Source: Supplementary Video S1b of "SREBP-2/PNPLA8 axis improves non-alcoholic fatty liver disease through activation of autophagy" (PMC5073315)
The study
The authors ask how the transcription factor SREBP-2 and the lipase PNPLA8 relate to lipid storage and autophagy, using mice on a high-fat diet, primary hepatocytes and cell lines.

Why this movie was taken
It is, by its label and file order, the control for a companion movie of PNPLA8-GFP with LC3B. Living PC-3 cells were co-transfected with plasmids for LC3B-RFP (red, marks autophagosomes) and GFP alone (green, not fused to PNPLA8), and filmed by confocal time lapse about 24 h later, at 37 °C. No drug treatment is stated. Transfection is transient, so cells may differ in expression. Four panels: red channel top left, transmitted light top right, green channel bottom left, merge bottom right. Scale bar 10 µm. 72 frames, said to be shown at 3 frames per second; the real interval is not given and no clock is printed. The first and last frames show different cell arrangements; the paper does not say whether the field was changed.

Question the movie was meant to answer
How are the green signal and the red LC3B signal distributed in living cells, and how do they relate to each other over time, when GFP is expressed alone?

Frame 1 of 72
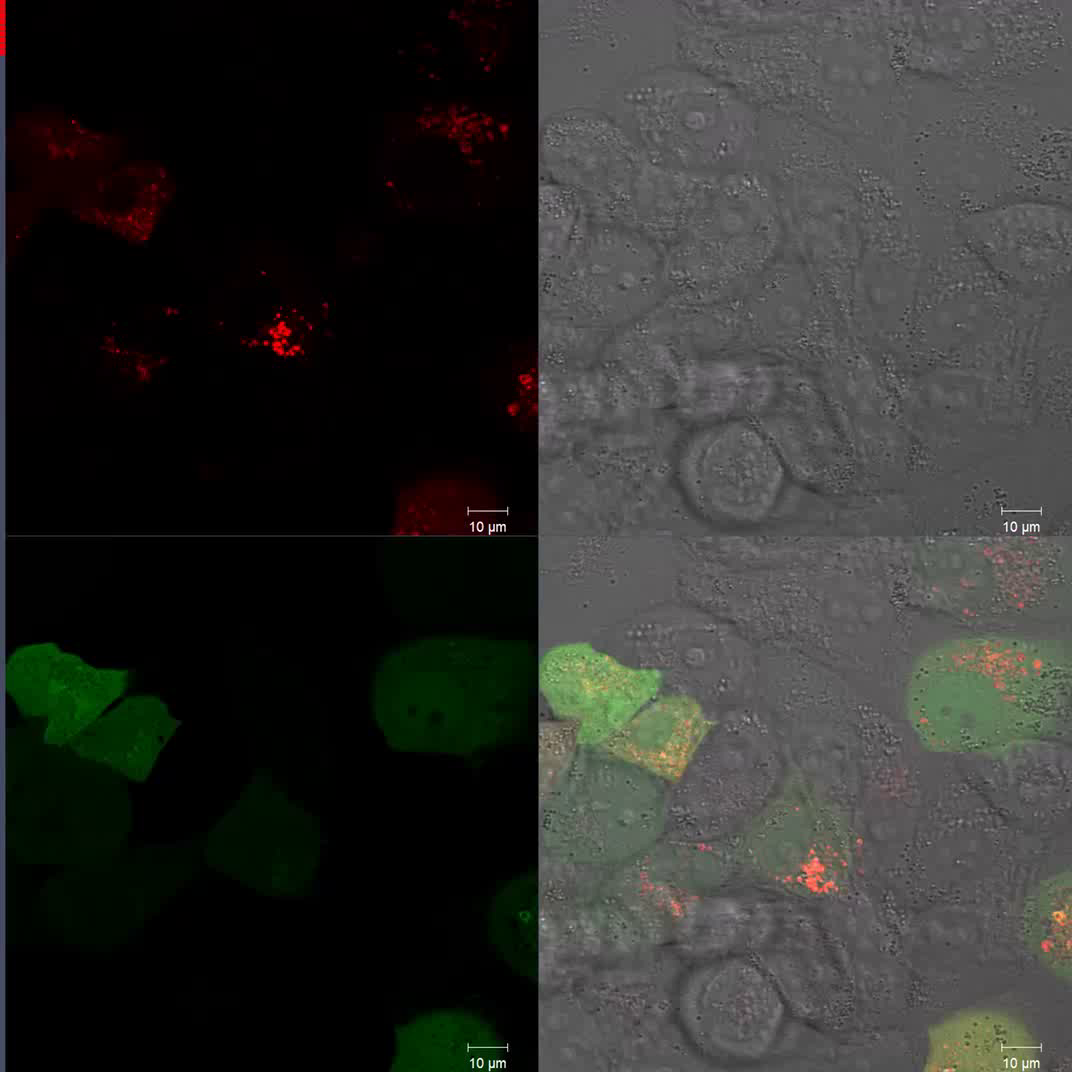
These PC-3 prostate cancer cells carry two reporters. LC3B is normally spread through the cytosol; during autophagy it is joined to a lipid and anchored to the forming autophagosome, which later fuses with lysosomes. Because RFP resists lysosomal breakdown while GFP is degraded there (PMC9385206), LC3B-RFP dots can be autophagosomes or autolysosomes, and LC3 can also sit in protein aggregates (PMC6625982). GFP alone has no targeting signal and is small enough to enter the nucleus, so this control asks how much overlap arises without PNPLA8.

At the start, GFP behaves as a soluble filler: it pervades cytoplasm and nucleus, and in the large cell at the upper right it leaves two dark round spots, probably nucleoli. LC3B-RFP instead gathers into puncta, often packed to one side of the nucleus, probably where microtubules deliver autophagosomes to lysosomes. The central cell has a dense cluster within faint, nearly even GFP, so most LC3B structures need not concentrate GFP. There are small exceptions: a few weak GFP specks lie in that cluster, the brightest cell has a GFP patch over its LC3B group, and a cell at the right edge shows a compact, partly ring-like GFP focus on its LC3B dots. GFP taken up as bulk cargo is one possible source. Expression varies widely, and the bottom cell keeps much of its LC3B diffuse, so mixed signal there mainly reflects co-expression. One frame shows steady-state abundance, not autophagic flux.

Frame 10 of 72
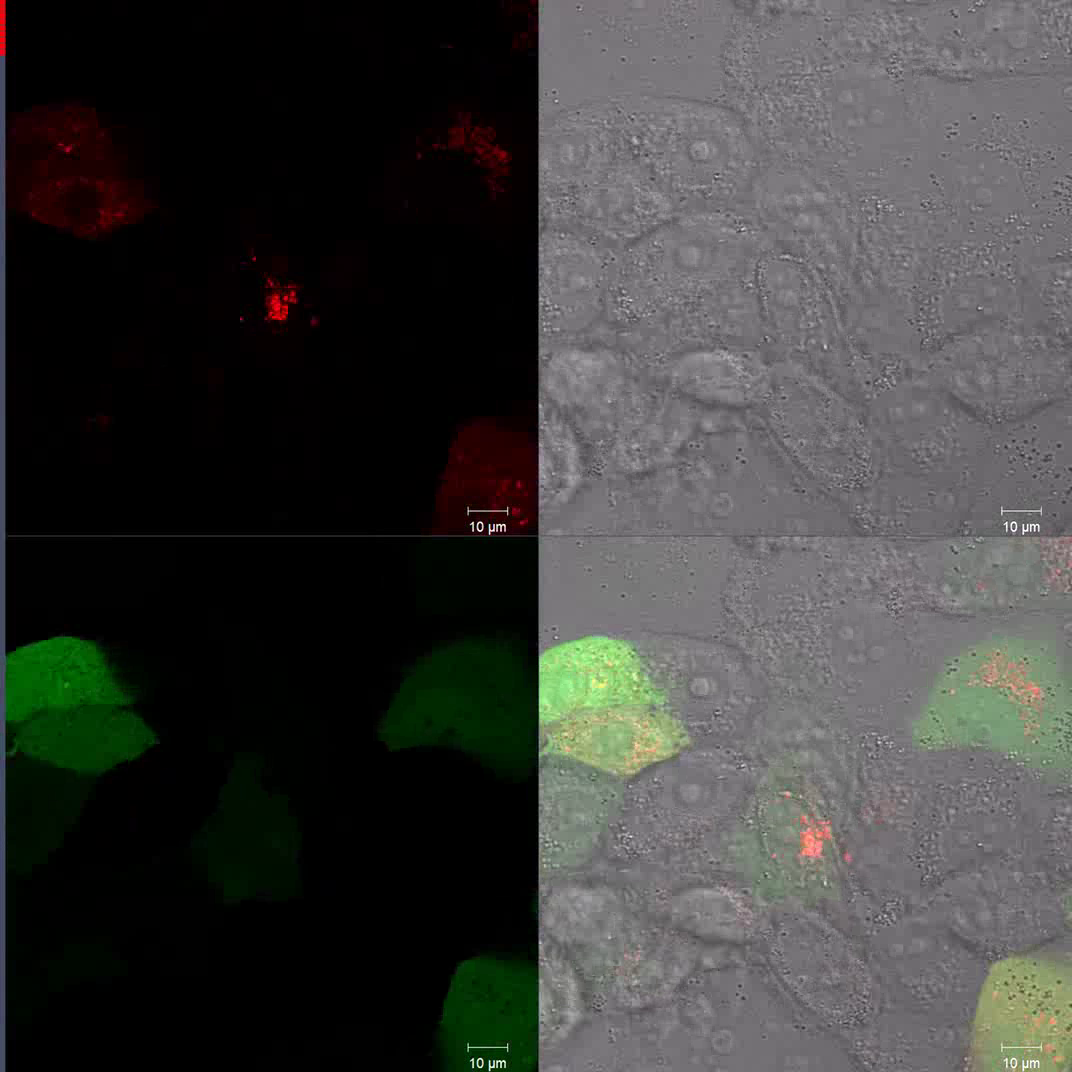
The cells are crawling and remodelling their contacts while their reporters keep largely the same division of labour. The two bright cells at the upper left press into a compact, flatter-bordered pair, the upper-right cell changes from broad to tapered, and the right-edge cell slips out of the field, briefly shows its margin again and leaves, so its GFP focus cannot be followed here. Shifts of many micrometres suggest minutes or longer between frames, probably too long to follow individual autophagosome runs.

In the central cell, LC3B-RFP puncta draw into a tighter cluster, its typical radius falling from about 4.5 to 3.6 µm, and the cluster shifts several micrometres as the cell reshapes. Dynein-driven transport toward the microtubule-organising centre could do this, but so could whole-cell movement or a focus change. GFP remains faint and diffuse there, without a matching cluster; only a single small GFP speck recurs on one LC3B punctum, up to twice its surroundings, while the many others have none. This strengthens the view that LC3B structures in general do not recruit it. The lower-left puncta nearly disappear from view; movement out of the optical section is as plausible as degradation, so this is not evidence of flux.

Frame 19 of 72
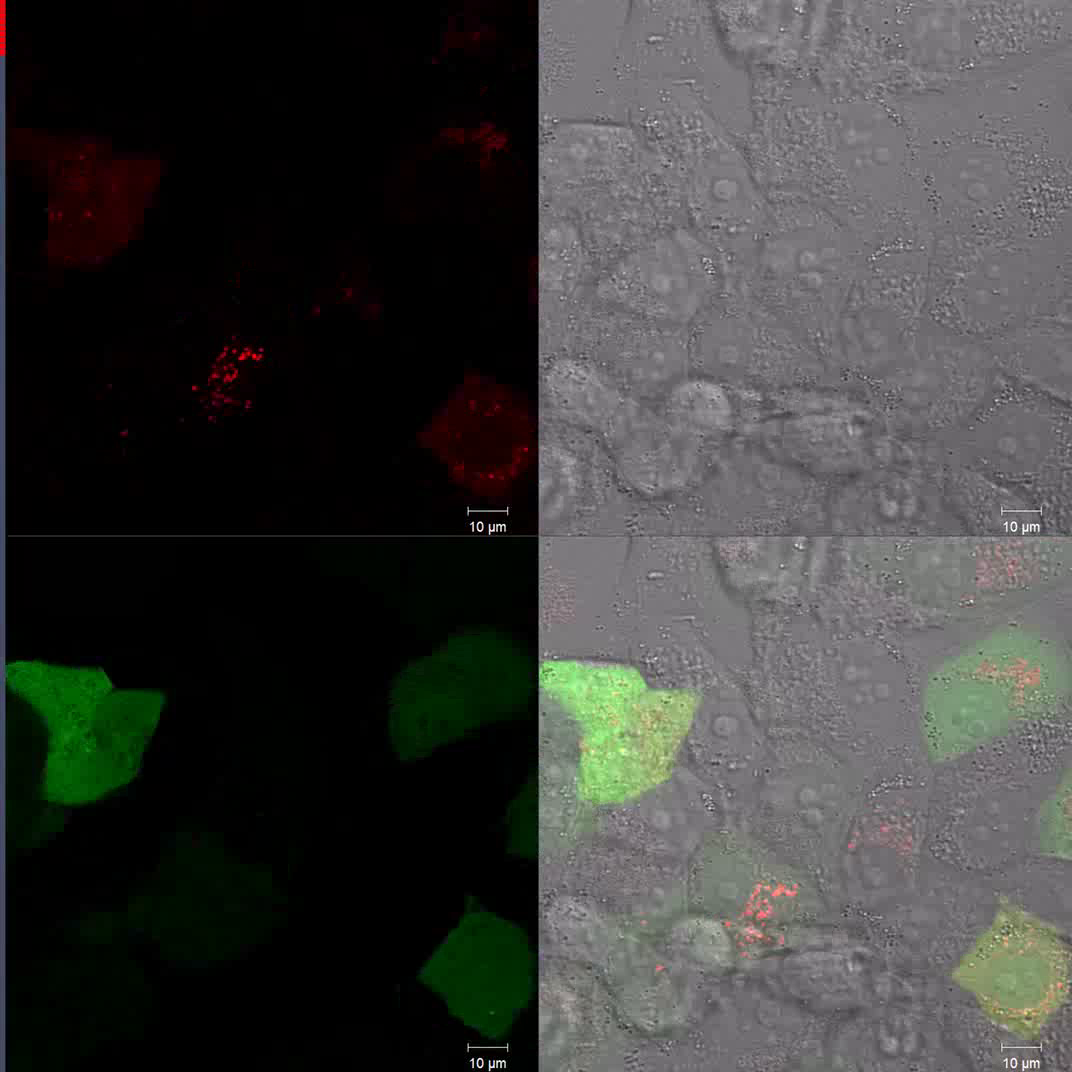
The central cell loosens its autophagic cluster again: the compact LC3B-RFP mass beside the nucleus elongates, then separates into distinct puncta as the cell reshapes and its nucleus moves along, the typical radius rising from under 4 to about 6.5 µm. The gathering seen earlier was therefore reversible, with no sign of one-way delivery or clearance. Shifting dynein and kinesin transport could spread the vesicles, but so could flattening or a change of focal plane. The puncta stay next to the nucleus, and GFP remains faint and diffuse whether they are packed or dispersed, apart from one small GFP speck that sits on an LC3B punctum in several frames, about twice as bright as its surroundings. Equally bright puncta beside it lack GFP, so bleed-through is an unlikely source; a pocket of engulfed or trapped cytosol is possible.

The lower-right cell pulls into a compact diamond, with LC3B-RFP dots around a nucleus that is dimmer in RFP but filled by GFP. This separates the reporters even where co-expression gives a mixed signal. Just right of the central cell, LC3B puncta appear in a neighbour with little detectable GFP. The upper-left pair rearranges, the brighter-GFP cell extending past its partner. A GFP-positive cell shows again at the right edge, possibly the one that left, without a clear view of its earlier focus.

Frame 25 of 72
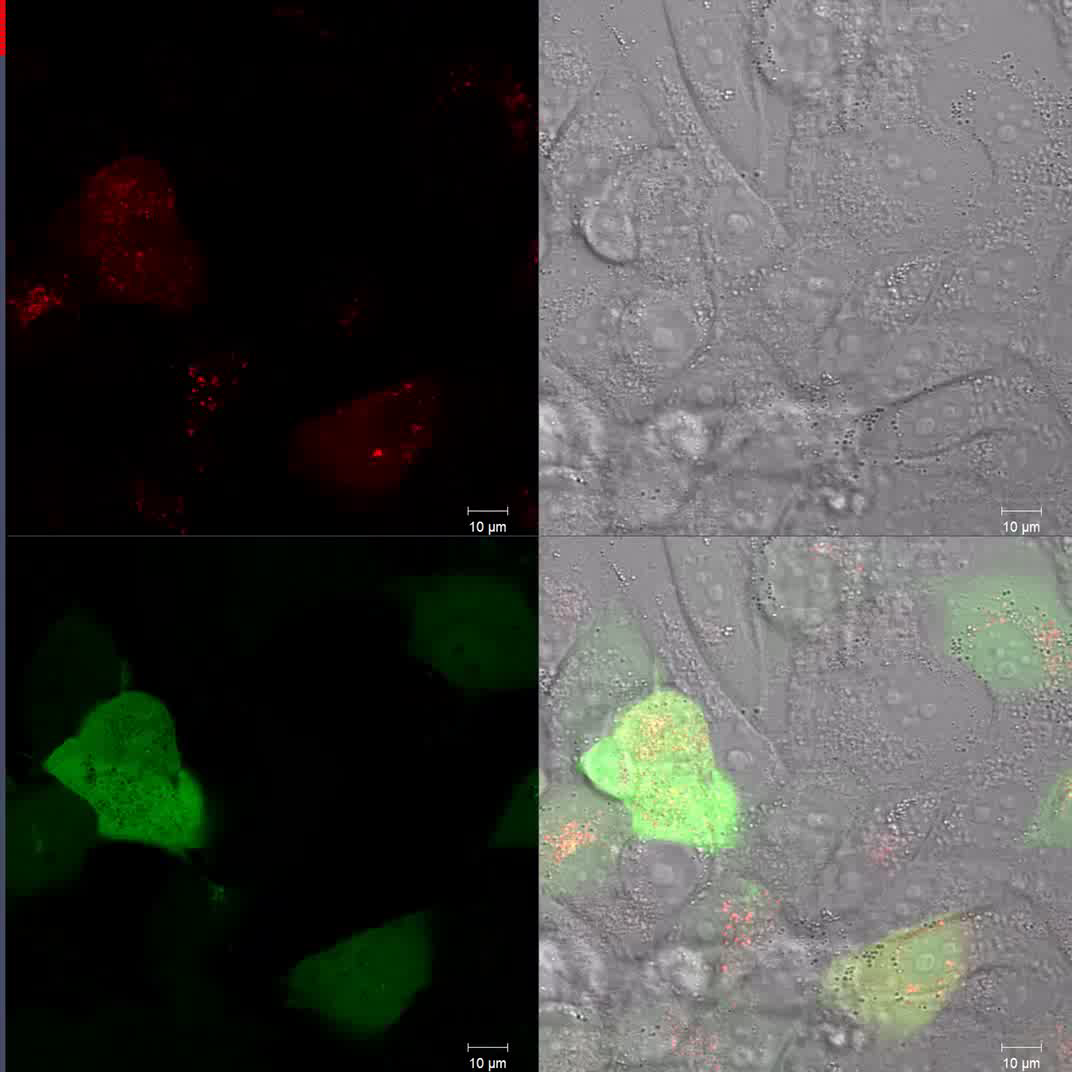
The cells keep migrating and carry their autophagic compartments with them. The lower-right cell elongates away from its old position, then pulls in its pointed front. It ends up many micrometres away with LC3B-RFP still partly diffuse, plus a few large puncta, the brightest appearing late. No matching GFP focus marks that punctum, so even a strong LC3B structure in a well-expressing cell need not collect GFP. It could be vesicles fusing or clustering, an aggregate, or a vesicle entering the focal plane.

The central cell's puncta dim and then brighten again as they redistribute, which argues against reading the dimming as clearance. The bright pair slide across each other, so mixed signal there may partly come from overlapping cells; tiny GFP-dark holes are probably vesicles or lipid droplets excluding it.

A cell entering at the left shows a small GFP focus in its dense LC3B cluster, another possible exception to GFP's independence. Engulfed cytosol, bleed-through or autofluorescence could explain it.

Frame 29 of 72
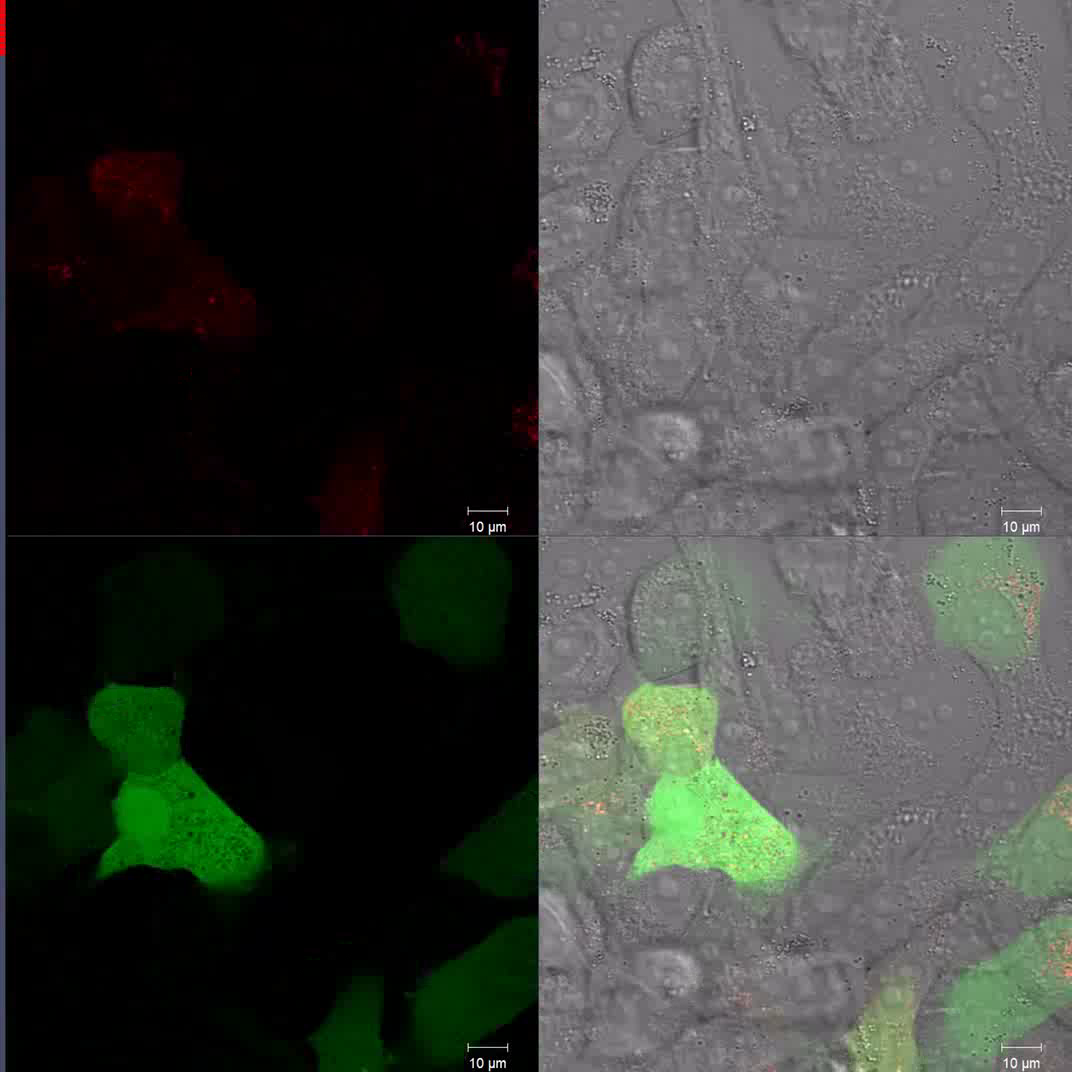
The two brightest cells pull apart from their overlap and keep only a narrow contact: the upper one becomes compact while its partner spreads into a triangle, its thin rear process shortening from view, probably through actomyosin contraction and shifting adhesion. The spread cell resolves the reporters better. GFP fills its nucleus more brightly than its cytoplasm, probably because the cytoplasm is crowded with small GFP-excluding vesicles or lipid droplets, while LC3B-RFP is dimmer over the nucleus and stays mainly cytoplasmic with fine dots.

The central cell's LC3B puncta fade step by step to near invisibility, and the left cell's cluster shrinks late. Loss in separate cells as they move and the focal plane apparently changes is weak evidence for lysosomal clearance. The left cell's GFP focus is also no longer distinct, so it was not a stable exception. The lower-right cell crawls toward the field edge; its bright punctum stays strong at first and carries a weak GFP excess, roughly a quarter to a third above its surroundings, then drops out within one frame while most of the cell is still in view. So abrupt a loss suits a vesicle leaving the focal plane at least as well as breakdown. Newly entering cells at the right confine LC3B to puncta while GFP spreads evenly, again showing no recruitment.

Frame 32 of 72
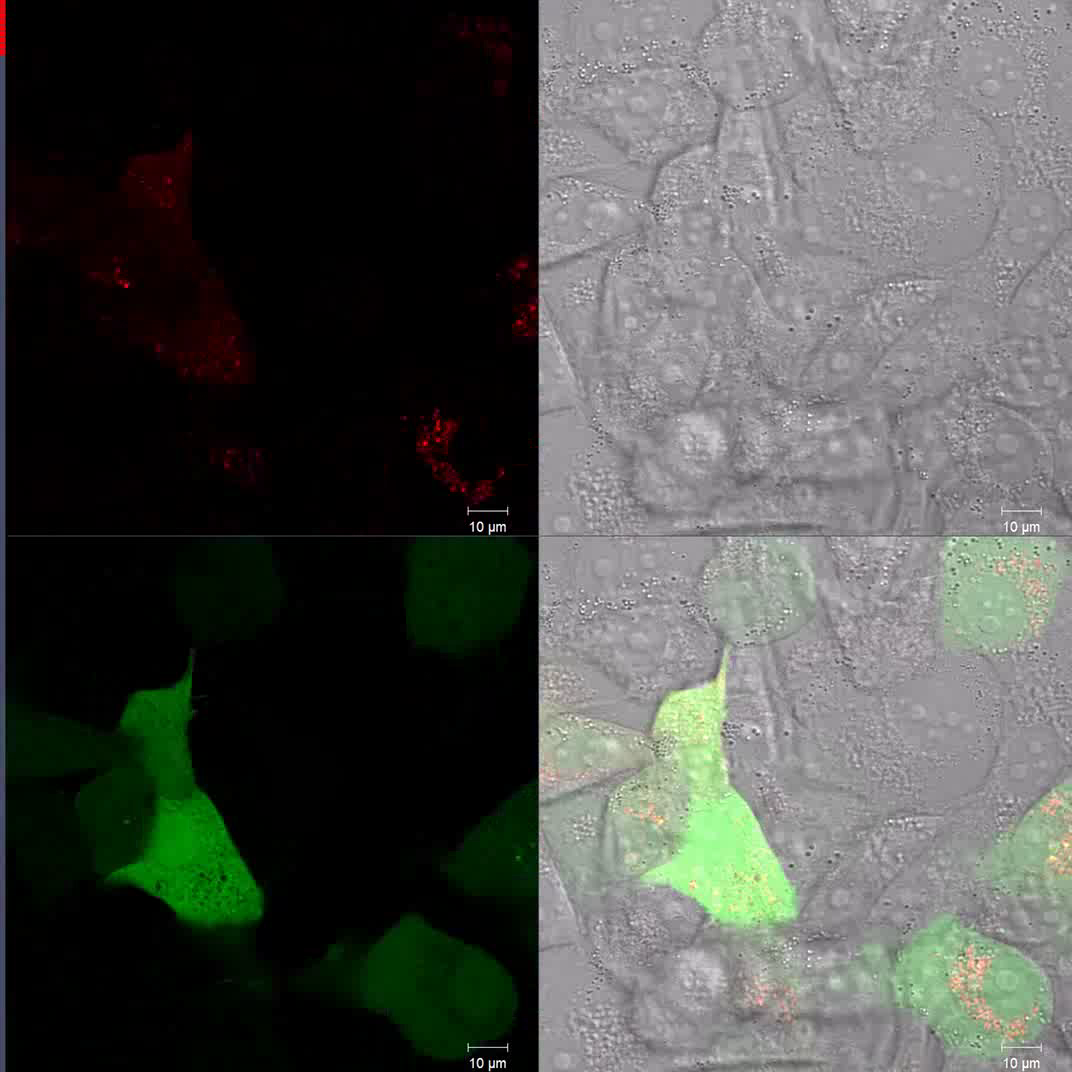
The bright upper cell stretches from a compact block into a column, drawing its corner into a thin process several micrometres long toward the faint GFP cell above. Because that neighbour moves away as the process lengthens, an adhesive tether is as likely as an actin-driven protrusion. GFP and diffuse LC3B-RFP both enter its base.

The cell entering from the right offers a cleaner test: its LC3B puncta begin clumped beside the nucleus and spread into a crescent around it, while GFP fills nucleus and cytoplasm without copying that pattern. In the left cell, the LC3B cluster nearly vanishes and then returns brightly, favouring movement or focus over clearance.

GFP specks reappear there, and others at the right edge, near the brightest LC3B puncta. Bleed-through fits less well, since the newcomer's bright puncta lack obvious GFP dots, although its stronger diffuse GFP could hide weak ones. Autofluorescent lysosomes, or cytosolic GFP engulfed but not yet acid-quenched, remain possible. GFP's independence therefore has small, intermittent exceptions.

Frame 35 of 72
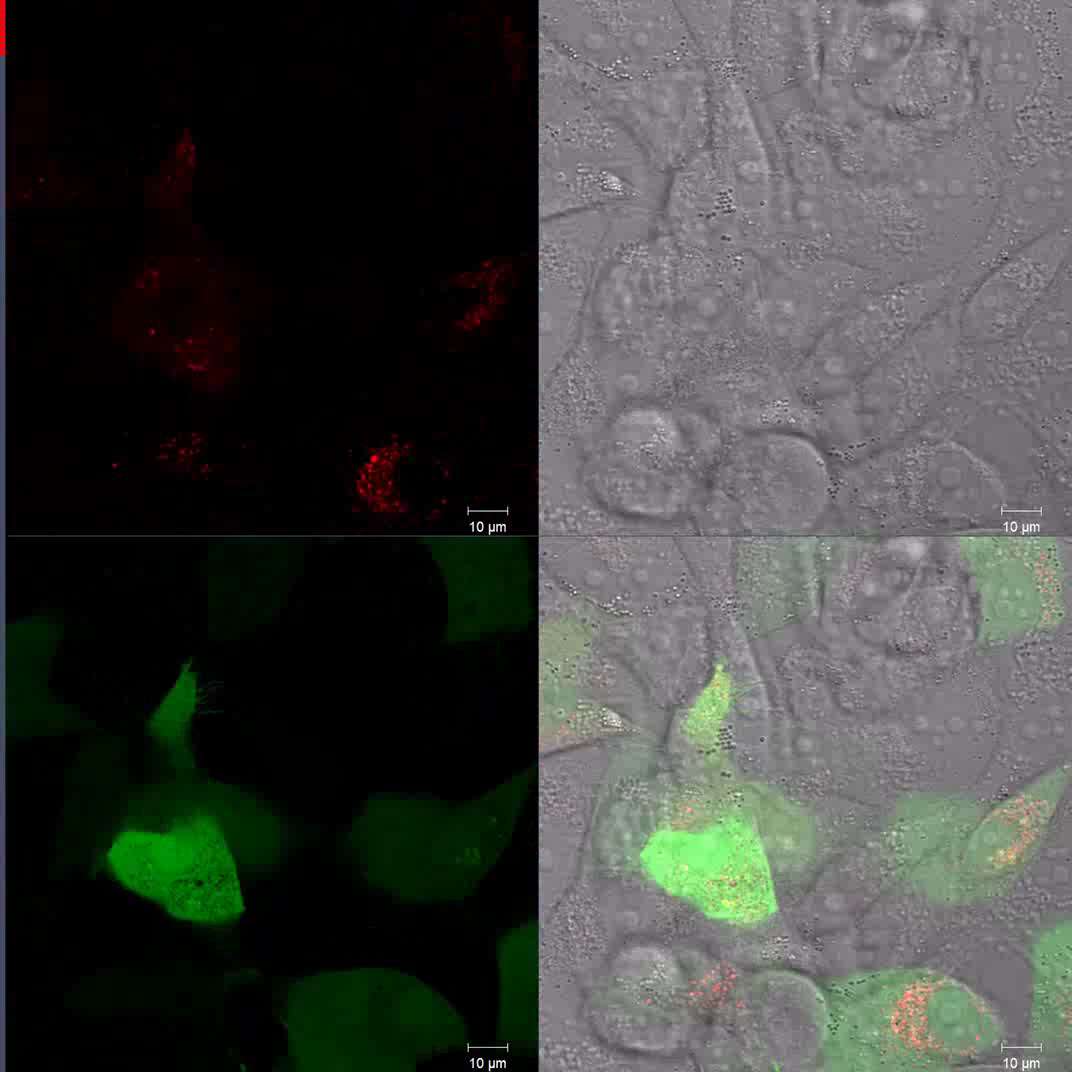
The upper bright cell is letting go of its extended contact. Its thin process collapses into a blunt, spiky edge, a pointed tip forms again with a faint trace beyond it, and the cell's visible upper part then narrows to a small spindle. The fine threads along its side are probably retraction fibres, membrane held by adhesions as actomyosin pulls the edge in, though filopodia are possible. The return of the tip shows the process was not steadily advancing.

A dim GFP and LC3B-RFP halo spreads around the brightest cell. The faint left cell may be crawling beneath it, or the upper cell's body may lie out of focus there, so LC3B puncta in this overlap cannot be assigned securely.

The right-edge cell moves into view and elongates, keeping GFP specks within its LC3B-rich region. That exception is thus more persistent than "intermittent" implied, but its origin remains open. The lower-right cell keeps its perinuclear LC3B crescent with smooth GFP, so the specks are not general recruitment.

